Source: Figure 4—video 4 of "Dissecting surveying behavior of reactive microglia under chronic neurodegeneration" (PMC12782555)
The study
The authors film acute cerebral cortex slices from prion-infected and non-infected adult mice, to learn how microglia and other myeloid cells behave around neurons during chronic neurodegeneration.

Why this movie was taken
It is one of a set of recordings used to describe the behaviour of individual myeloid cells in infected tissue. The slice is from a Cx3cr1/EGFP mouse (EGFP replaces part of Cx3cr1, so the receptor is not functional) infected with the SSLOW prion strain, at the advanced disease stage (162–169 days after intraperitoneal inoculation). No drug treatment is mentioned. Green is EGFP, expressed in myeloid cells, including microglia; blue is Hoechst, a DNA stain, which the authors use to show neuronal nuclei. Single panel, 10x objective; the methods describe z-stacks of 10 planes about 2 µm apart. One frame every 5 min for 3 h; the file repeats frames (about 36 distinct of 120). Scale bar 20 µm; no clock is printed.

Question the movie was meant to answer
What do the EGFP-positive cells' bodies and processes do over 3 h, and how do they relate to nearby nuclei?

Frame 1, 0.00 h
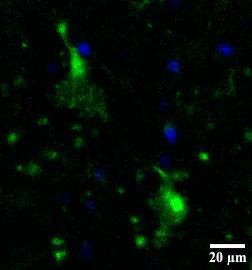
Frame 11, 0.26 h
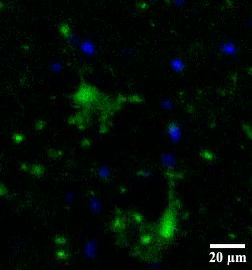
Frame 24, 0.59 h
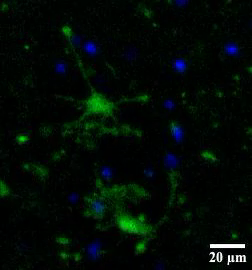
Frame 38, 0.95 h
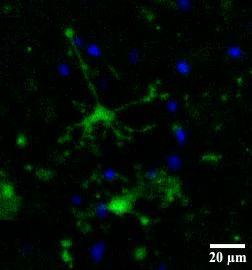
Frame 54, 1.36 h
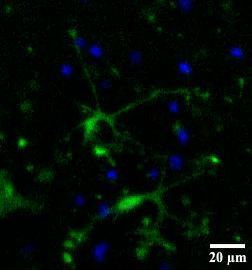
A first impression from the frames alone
The rear bulb stays beside one cell for about 2 h, the longest attachment of a tracked cell to a nucleus site. Frames: the bulb keeps its place as the soma moves away. As Hoechst loads, a nucleus emerges beside it (faint by about 0.4-0.8 h, clear by 1.1 h), roughly 7 µm from the bulb, centre to centre, and the spacing hardly changes. The bulb dims and the stalk end still lies there at 2.05 h; by 2.13 h it has shortened away. The notes treated the bulb only as a tether and counted two shorter associations as the long ones. Established: microglia can form specialised process junctions on neuronal cell bodies. Inference: the bulb may be a lasting contact with a cell that the migrating cell keeps while its soma explores elsewhere. In this projection it could also be attached to matrix, a vessel or another process nearby.

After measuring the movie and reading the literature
Migrating cell's rear end stays put two hours
One migrating immune cell in a prion-infected mouse brain slice left its bulb-shaped rear end fixed in the tissue for about two hours before pulling it in; a nucleus lies about 7 µm away in the flattened image, but the movie cannot show that the bulb was holding on to that cell.

What would decide this finding is missing: depth, a neuronal membrane marker, and many bulbs compared with random points. The movie holds one such bulb (1 cell, 1 movie), and I found no clear equal in 0 of 5 other movies, searched by eye.

The bulb itself is real and still. In the raw file it slides about 7 µm with the field. After registration to seven nuclei its position varies by about half a micrometre up to 1.72 h, within a fixed search window. Its distance to the emerging nucleus is 5.4-7.8 µm up to 1.97 h; a faint end is left at 2.05 h and nothing at 2.13 h. The soma goes from about 22 to 50 µm away in the first hour. Two hours is a minimum. Whether it is the 'longest' contact was not measured.

The nucleus was probably there throughout: 14 of 16 other traced nuclei also end brighter, as expected of dye entering the slice. One measurement complicates the end. Between 1.79 and 2.05 h a fixed punctum and four nuclei dim and later recover, so focus probably changed briefly. The bulb's earlier drop at 1.10 h is not shared, and after 2.13 h it never returns while the stalk is visibly shorter. Retraction is therefore the better reading.

The link between bulb and nucleus is not shown. Constant spacing is what any two fixed objects give. About one eighth of the field lies within 7 µm of a visible nucleus, in a projection of about 20 µm of tissue. Of two held ends that I measured, one was 20 µm from any visible nucleus. In favour of contact, the stalk runs 2-5 µm from the nucleus' centre, the lower cell's rear stalk ends near a nucleus by eye, and a process in fig5-video3 ends at nuclei for many frames.

The best reading is a rear end left stuck in the tissue and later retracted (inference, about 65%); the anchor and the trigger of release are untested. The source paper is the nearest known work: its legend for this movie reports that some processes retract while somata translocate along others, and it reports contacts of up to hours. I opened Figures 4 and 5 and part of the checklist and found no rear bulb; the other figures remained unopened. What is left as new is the timing and position of one bulb.

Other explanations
1. Lasting contact with the cell body of that nucleus, about 20%. For: spacing of 5.4-7.8 µm, about 2 µm edge gap, stalk along the flank, last visible end near the nucleus rim; a process ending at nuclei in fig5-video3 and the lower cell's stalk by eye. Against: fixed spacing is expected of any two immobile objects; no membrane or neuron-specific marker; projection of about 20 µm with a 10x lens; chance proximity about 12-17%.
2. A specific other anchor (vessel, matrix, another process), about 10%. Not labelled, so neither supported nor excluded; it overlaps with the best explanation.
3. Focus change producing the bulb's fading and the nucleus' appearance, about 5% for the whole event. For: bulb and nucleus intensities correlate at -0.88, and the punctum and 4 nuclei dip between 1.79 and 2.05 h. Against: both bulb and nucleus trend with time, which alone gives such a correlation; the 1.10 h drop is not shared; the dips recover while the bulb does not. It probably does affect brightness in 1.79-2.05 h.
4. Drift or repeated frames creating the stationarity: not supported after registration and removal of repeats.

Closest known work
PMC12782555 (source, opened, read in part): nearest. Same: soma translocation along processes, retraction of others, neuronal contacts up to hours. Different: no rear bulb in what I read. Left as new: only the timing and position of one bulb.
PMC13365027 (opened, keyword passages): mobile microglia in aged-mouse slices; no trailing bulb in those passages.
PMC10629543 (opened, keyword passages): in vivo microglial movement measured by soma position; no rear tether in those passages.
PMC4916329 (opened, keyword passages): microglial processes contacting swollen axons in slices, without soma migration.
PMC10431918 and PMC3808352 (not opened; search openings only): rear (uropod) detachment and retraction as regulated steps in neutrophils; same general kind, different cell.
Somatic purinergic junctions (Cserép 2020): seen only as cited by others, not opened.

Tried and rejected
Drift as the cause of stationarity: not supported after registration. Arrival of a new cell: not supported, since 14 of 16 other traced nuclei also end brighter.
Green puncta against chance: 1 of 24 within 7 µm of a nucleus, against 12.7% of random points. The detection included cell bodies and debris, so I give it no weight, although it does not favour nuclear targeting.
A point probe on the lower cell's rear stalk missed its tip, so that stalk is judged by eye.
Micrometre values for fig8-video2 in a check are invalid because the scale-bar detector picked a whole-row border; its 'top bulb' track was also lost. Only the pictures are used.
My first version said that the fixed punctum keeps its brightness throughout. That was wrong: it dips at 1.79-2.05 h.

